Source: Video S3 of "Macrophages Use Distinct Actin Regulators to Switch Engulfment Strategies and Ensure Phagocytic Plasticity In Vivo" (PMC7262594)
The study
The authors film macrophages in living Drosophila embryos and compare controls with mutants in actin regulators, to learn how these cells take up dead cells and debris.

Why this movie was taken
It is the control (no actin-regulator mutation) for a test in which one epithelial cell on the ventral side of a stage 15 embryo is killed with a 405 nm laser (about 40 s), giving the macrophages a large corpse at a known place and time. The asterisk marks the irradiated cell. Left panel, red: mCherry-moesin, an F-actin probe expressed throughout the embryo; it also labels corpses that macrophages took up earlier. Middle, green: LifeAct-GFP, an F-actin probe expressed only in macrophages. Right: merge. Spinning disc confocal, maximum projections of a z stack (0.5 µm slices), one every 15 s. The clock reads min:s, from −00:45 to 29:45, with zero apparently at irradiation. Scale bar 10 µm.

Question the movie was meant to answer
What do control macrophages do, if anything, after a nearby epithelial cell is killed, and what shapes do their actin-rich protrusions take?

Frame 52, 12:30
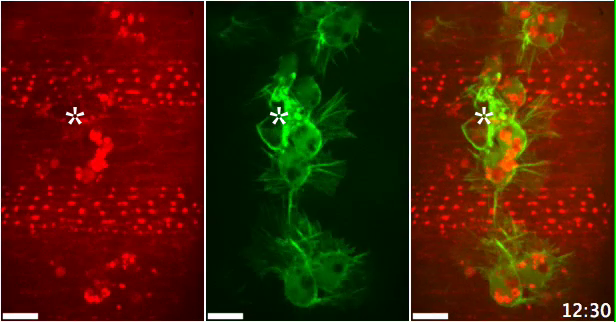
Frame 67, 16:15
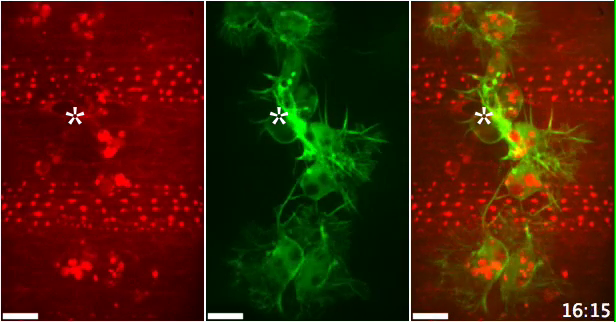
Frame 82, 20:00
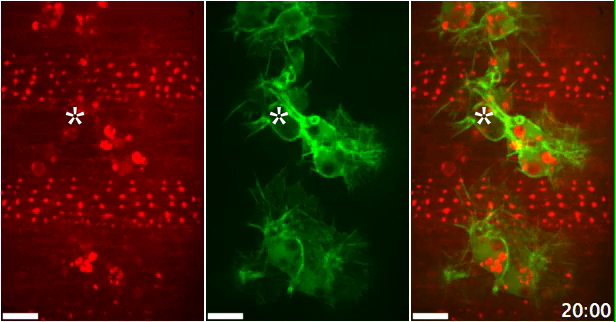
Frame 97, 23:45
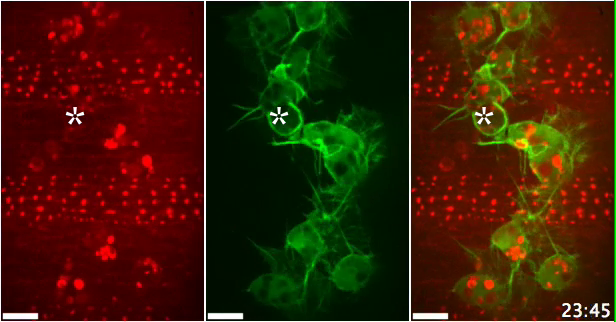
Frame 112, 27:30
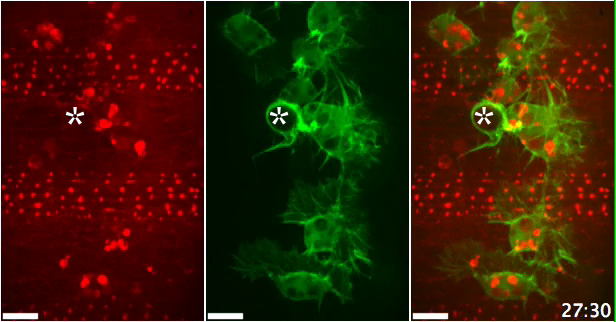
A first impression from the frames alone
A corpse-sized actin enclosure starts angular, rounds up, and keeps F-actin for about 19 minutes. Seen: a thin LifeAct arc frames a dark space about 8 µm wide from about 10:45. It is angular until about 13:15, rounded by 14:15, a crisp ring by 22:45-23:45, thick-walled around 26:15-27:30, and reduced mainly to a one-sided crescent by 29:45. It stays close to the ablation site while macrophage bodies slide past. Established: actin usually leaves a phagosome soon after closure. Inference: a very large corpse may hold the cup in a slow or stalled state, perhaps because it is still attached to the epithelium. The angular-to-round change could mark the corpse detaching from its neighbours or rim tension taking over. A rounded macrophage edge remains possible.

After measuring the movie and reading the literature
Macrophages' actin pocket completes slowly around big corpse
In one fly embryo, an open actin pocket beside a laser-killed skin cell dims and then brightens again into a nearly round ring about 9 micrometres wide that stays strong for about seven minutes, an example of slow uptake of a large corpse rather than a steady 19-minute actin coat.

A killed epithelial cell is nearly as large as the macrophage that must eat it. The first reader saw an actin outline beside it go from angular to round and hold actin for 19 minutes, and asked whether a large corpse stalls the cup. There is one event, and no other opened movie repeats the experiment in control cells (0 of 5).

What the movie cannot test comes first: no corpse label survives, there are no z-slices, no closure marker, and the asterisk hides the upper edge during the change. Closure, cause and the number of macrophages involved are therefore open.

The structure is there. A pocket appears near 10:45, looks angular until about 13:30, oval near 19:00 and a crisp ring from about 22:30, finally about 8.7 µm wide. Contour circularity rises, but the asterisk covers part of the early outline, and a circle fit to the exposed arc did not confirm rounding and failed on the obviously round ring too. Rounding thus rests on sight and a partly confounded fit.

It probably surrounds the killed cell. A red body appears in two frames just after irradiation close to where the pocket later forms, though not at that spot in the other five frames tested, and the pocket lacks the bright corpses found in macrophage areas.

The 19-minute coat is not steady. Free-side actin is strong, nearly disappears around 15:00, surges at 22:45-23:30 and declines, while macrophage brightness elsewhere is constant. A strong ring is present in all 30 frames from 21:45 to 29:00, a score reached by 0 of 250 random positions; a weaker outline may exist from about 17:00. Three small rings in this movie last about 0.5-2 minutes, but a scar ring and a stage 12 cup last about 4 and 3 minutes, so I do not claim that size sets lifetime.

My reading is one large corpse, held in an open pocket and later enveloped in a second actin build-up. A second macrophage, a change of object, or a renewed coat on a sealed phagosome remain possible.

The paper already reports cups about 10 µm wide and a climactic envelopment after smaller bites; Figure 2B shows round and pointed cups and Figure 2A a corpse rounding as it is extruded. Figure S1 adds nothing on control timing. Schlam and colleagues showed that cups on 8.3 µm beads end with actin at one site by 8 minutes and that stalled cups keep actin. What is left as new is a single dip-and-rise trace in vivo: a modest case of known behaviour.

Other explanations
1. Rounded edge of a macrophage body, no corpse. For: early interior (37-49) approaches a dim neighbouring cell (about 57 above background). Against: no bright red corpses inside, interior later falls to 19, complete ring forms at the ablation site. 8%, mainly for frames 45-82.
2. Two objects: an early lamella edge, then a separate cup. For: centre shifts 6.6 µm, rim nearly vanishes at about 15:00, area rises from 40 to 73 µm². Against: lower boundary continuous through frames 73-90, and the area rise partly follows the asterisk being uncovered. 25%.
3. Sealed phagosome with a renewed actin coat. For: fall then rise of rim actin; weak near-complete outline from about frame 70 (scores 18-35), which my first version of this report wrongly discounted. Against: pocket is angular and open-looking when actin first dims. 20%.
4. A second macrophage makes the second wave. For: several cells touch the ring and the final crescent faces them. Compatible with the best explanation; cannot be tested. 35%.
5. Bleaching, display or focus artefact. Against: stable reference, 0-5% local saturation. 3%.
6. The angular outline is the epithelial cell's own shape, rounding as it is extruded. For: Figure 2A shows such rounding in Annexin V. Not separable here.

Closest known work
Nearest: PMC4634337 (Schlam 2015, opened in passages). Macrophages taking 8.3 µm beads gather actin at about 1 min, clear the base at 3 min and at 8 min, once sealed, keep actin only at the scission site; PI3K-blocked cups stall and actin persists. Same: target size, late one-sided actin, persistence in an unfinished cup. Differs: cultured cells, IgG beads, no described dip and second rise in the passages read. Left as new: one in vivo trace with such a dip and rise.
PMC7262594 (source, opened in passages): same cups, no time course of one cup.
PMC5897098 (Maxson 2018, opened in passages): frustrated phagosomes on fungal filaments keep an actin cuff at least 90 min. Same: stalled cup keeps actin. Differs: neck cuff on a target too long to enclose.
PMC7612538 (CharON, opened in passages): several macrophages often needed for one fragmenting corpse in fly embryos; the passages report no cup actin.
Search abstracts only: PMC8585483, PMC13142426, PMC9184625.

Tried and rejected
First contour fit shrank onto the inner edge and jumped from 22 to 33 px at frame 84; replaced. Circle-fit residual on the exposed arc: failed its own positive control, the round final ring, and does not support rounding. Red signal inside the late ring as corpse marker: uninformative. Size-dependent ring lifetime: dropped as a general claim, because the 3 small rings were picked by eye and a mutant ring (about 4 min) and a stage 12 cup (about 3 min) last longer. "Not complete before frame 89": withdrawn, since scores of 18-35 at frames 70-88 are mostly above the null 95th percentile. The plot axis in a check runs 0.5 min early because the first frames are unevenly spaced; times here follow the clock.

